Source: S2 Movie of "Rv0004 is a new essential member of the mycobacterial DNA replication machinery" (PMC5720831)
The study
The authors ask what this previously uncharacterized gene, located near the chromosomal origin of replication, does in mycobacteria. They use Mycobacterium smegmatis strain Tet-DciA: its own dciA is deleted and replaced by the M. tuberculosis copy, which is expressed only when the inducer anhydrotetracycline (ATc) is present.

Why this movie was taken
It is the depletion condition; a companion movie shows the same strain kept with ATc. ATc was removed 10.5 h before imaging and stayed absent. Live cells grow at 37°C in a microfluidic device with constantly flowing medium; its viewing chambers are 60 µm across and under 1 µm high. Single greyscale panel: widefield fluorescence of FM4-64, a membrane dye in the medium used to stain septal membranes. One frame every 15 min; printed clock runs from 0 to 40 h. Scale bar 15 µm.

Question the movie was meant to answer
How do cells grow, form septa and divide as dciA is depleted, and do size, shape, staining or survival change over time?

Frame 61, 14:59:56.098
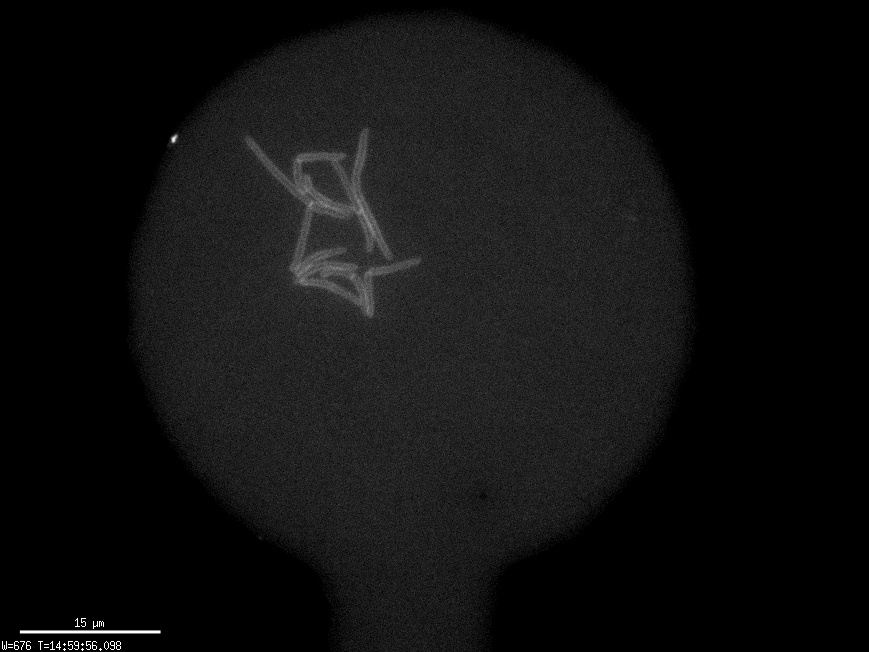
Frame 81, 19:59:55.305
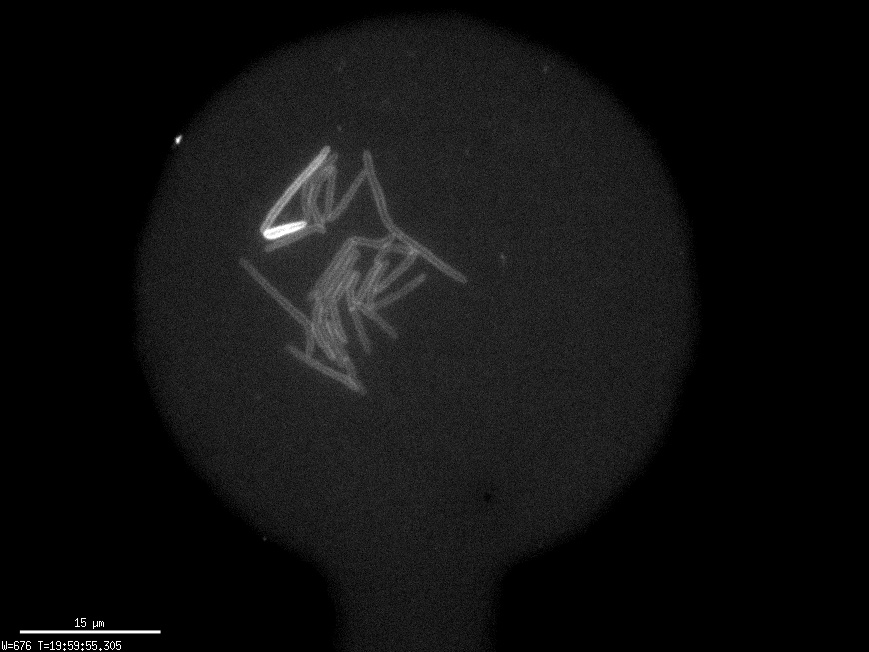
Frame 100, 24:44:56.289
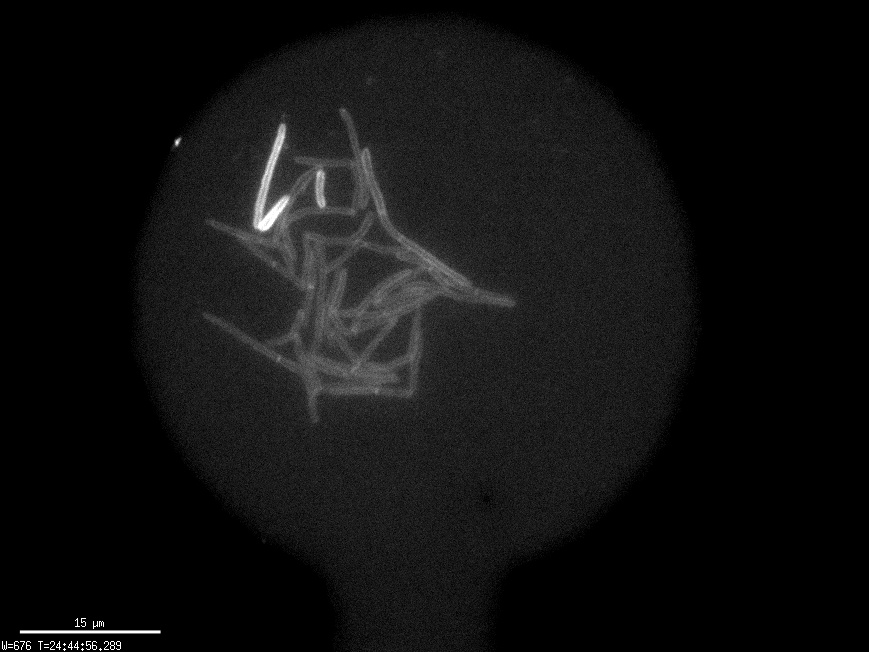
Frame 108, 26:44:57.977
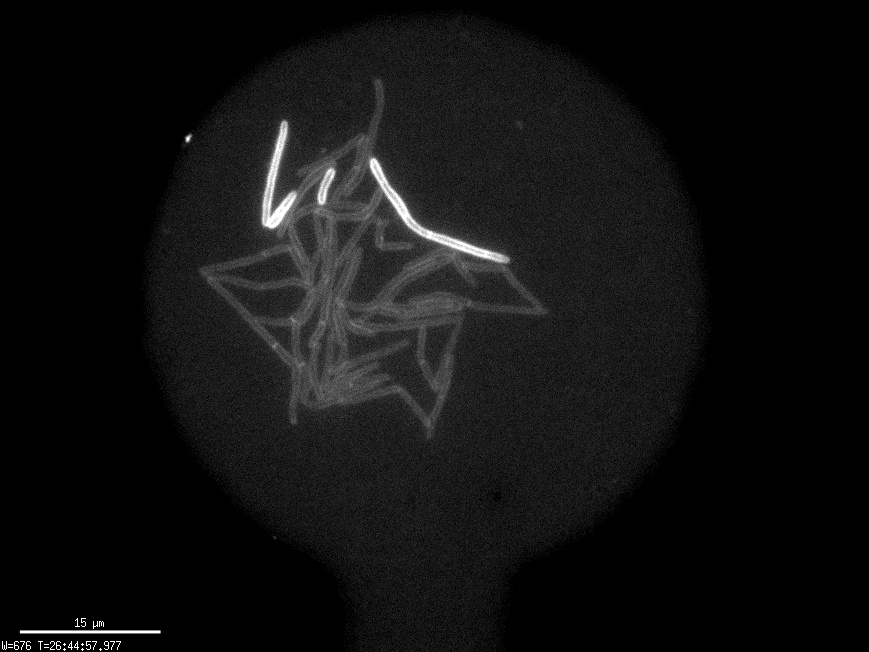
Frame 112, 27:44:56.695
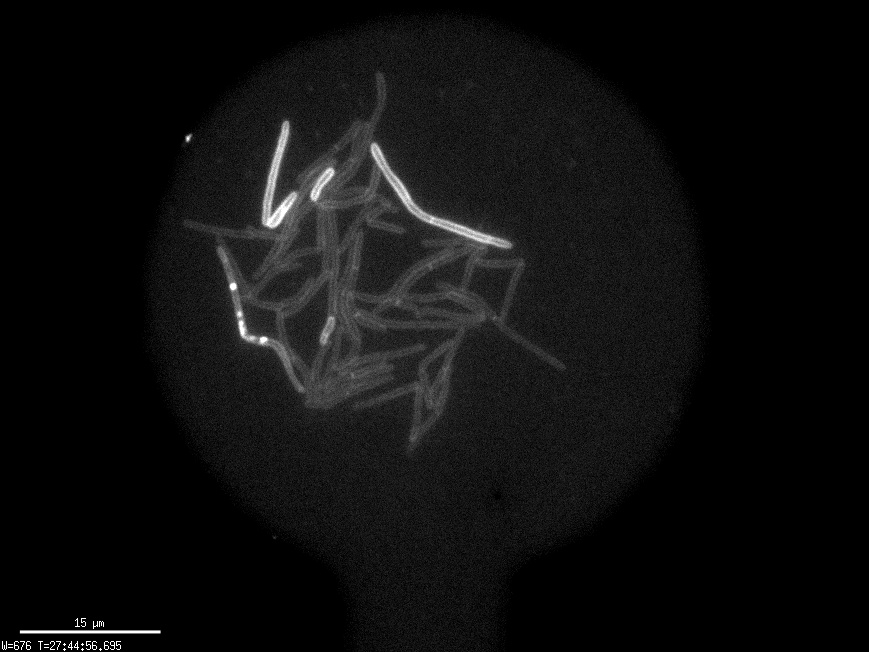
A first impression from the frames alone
One sister's dye uptake flares, partly reverses, then climbs again. In the frames, the short sister stains strongly right after the snap near 16:15 and stays bright. Its long partner stays only slightly raised, flares along its whole length around 18:00-18:15, is clearly dimmer again soon after (18:30 in the notes, frame 78 in the sheets), then rises slowly over hours. Dim neighbours do not flare with it, so a general illumination or dye change is unlikely. A one-way loss of the membrane barrier should not fall back. Possible causes (inference) are a transient leak that partly resealed, a change in membrane potential or efflux that briefly altered dye loading, or a brief change in this cell's focal height.

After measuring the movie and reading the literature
One bacterium's dye stain flares, then falls
In one of six brightly stained DciA-depleted mycobacteria that were traced, membrane-dye staining rose about 60% within 15 minutes along the cell, fell about 40% half an hour later, then climbed again; a briefer flash also appears in the untreated-control movie, so it may have nothing to do with DciA loss.

What could not be tested comes first. FM4-64 is the only signal, frames are 15 min apart, and there is no voltage dye, impermeant dye or z-stack. The cause is therefore unknown.

The observation itself is real, in 1 of 6 bright cells traced in this movie. After the pair snapped into a V near 16:15, the short sister took up dye steadily while its long partner stayed slightly bright. At 18:00 the long cell's staining rose 59% in one step, held at 18:15, and fell 42% at 18:30. It then climbed over about three and a half hours to match the first peak, with a smaller second flare at 19:45.

The obvious artefacts fail. The attached short sister did not fall. Two measured neighbours, nearby dim cells across the whole period, and the chamber background were flat. The signal was summed across the cell, its two-edged profile was kept, all four length segments changed together, and no pixel in it was saturated.

On meaning, I have narrowed my first reading. The cell was lengthening at about 0.56 um/h before the flare and not at all in the hours after it. The authors call growth arrest with dye uptake death. But the length points are noisy and the moment of arrest is not fixed. That the flare was an early, partly reversed step of failing is inference from one cell. A leak that partly resealed, a passing change in potential or efflux, or altered dye binding all fit.

Rechecking the control changed the specificity claim. In S1, with ATc, one short cell is nearly twice as bright for one frame (101) and dim again in the next, with its neighbours unchanged. Overlap of two adjacent cells is not excluded there. If it is genuine, brief flares occur without depletion and need not precede death. A scan for falls over 15% found only the known event among true whole-cell reversals in the depletion movie; it misses smaller flickers. Nothing here ties the flare to DciA.

The paper reports the one-way version only: dead cells stop elongating and brighten rapidly. The figures I opened, Fig 3, S2 Fig and S3 Fig, show lengths, DNA and fixed cells, not dye over time. Transient, neighbour-independent potential changes linked to later death are known in other bacteria, and later loss of a death stain in Corynebacterium. What is left as new is one cell's two-frame reversal and renewed rise. It is a modest caution against scoring death from one bright frame. Many deaths, in both conditions, imaged every 1-2 min with independent dyes would decide it.

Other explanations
(1) Non-specific dye or imaging flash unrelated to cell state, about 10%. For: the one-frame S1 candidate. Against: it lasts two frames here, recurs smaller at frame 80, and background is flat. (2) Ordinary one-way death staining followed by loss of bound dye or lipid, about 10%. For: death staining is common here and two other bright cells fade after peaking. Against: those fades take hours, and this signal climbs again. (3) Focus or height change, about 5%. Against: integrated signal changes with peak, profile shape persists, the attached sister does not dip, and the chamber is 0.8-0.9 um high. (4) Overlap with a neighbour, about 3%. For: the rise (about 510-540 units) is not far above one dim cell (about 410). Against: it needs a cell lying along the full length including the tip, and none is seen. Overlap is a stronger rival for the S1 candidate. (5) Global light, dye or display change, <2%: flat neighbours and background; S1 does have whole-field jumps (frames 29, 69). (6) Dye orientation with rotation, about 2%: the V turns gradually while the signal steps. Tracking error is excluded by eye.

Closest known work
Nearest: PMC5720831 (passages opened): same movie, growth arrest plus a rapid FM4-64 rise as the death marker; left as new is only one cell's two-frame reversal and renewed rise. PMC9847958 (passages opened): single Neisseria gonorrhoeae cells transiently hyper- or depolarise independently of neighbours, with hyperpolarisation linked to death; differs in species, dye (TMRM) and duration (1-2 min). PMC5007472 (passages opened): Corynebacterium glutamicum under PI perfusion; some dead cells lose stain, tied to DNA loss or lysis; no renewed rise in the passages read. PMC6511025 (passages opened): stimulus-induced potential changes in B. subtilis and E. coli; differs as externally driven and fast. PMC5589797 (passages opened): M. smegmatis under drug, PI scored positive or negative; no reversal in the passages read. PMC12415194 (search abstract only): transient poration of lipid membranes by peptides. Ten searches found no transient FM4-64 flare in a mycobacterium.

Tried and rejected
Against my reading: (a) the S1 frame-101 flash, which I had dismissed unseen; (b) 5 of 6 traced bright cells in the main movie show no abrupt reversal (component tracks merge after about frames 131-150, so later values were not used); (c) the length evidence is weak: tip-to-hinge values scatter by 0.2-0.5 um (9.82, 9.30, 9.74 at 75-77), frames 66-71 are affected by touching cells, and the flat short-sister check used end-to-end length, not the hinge method; (d) slow growth of 0.17+-0.06 um/h is still fitted across 72-82, so arrest at the flare itself is not established. Scan at >15% fall: main 3 hits in 444 object-frames, this event plus two cells that moved (frames 151, 152); S1 1 hit in 180, the frame-101 cell. At >7% it adds a septum (frame 68) and an S1 overlap (frame 94). It finds the known event but misses the frame-80 flicker. A flash scan gave 20 main hits: this event; the other hits viewed were moving or already lastingly bright cells; not all were viewed. 'R long' drifts 182 to about 145 and 'Left' 159 to about 104 over hours: not abrupt. Rejected: global brightness, focus, clipping.

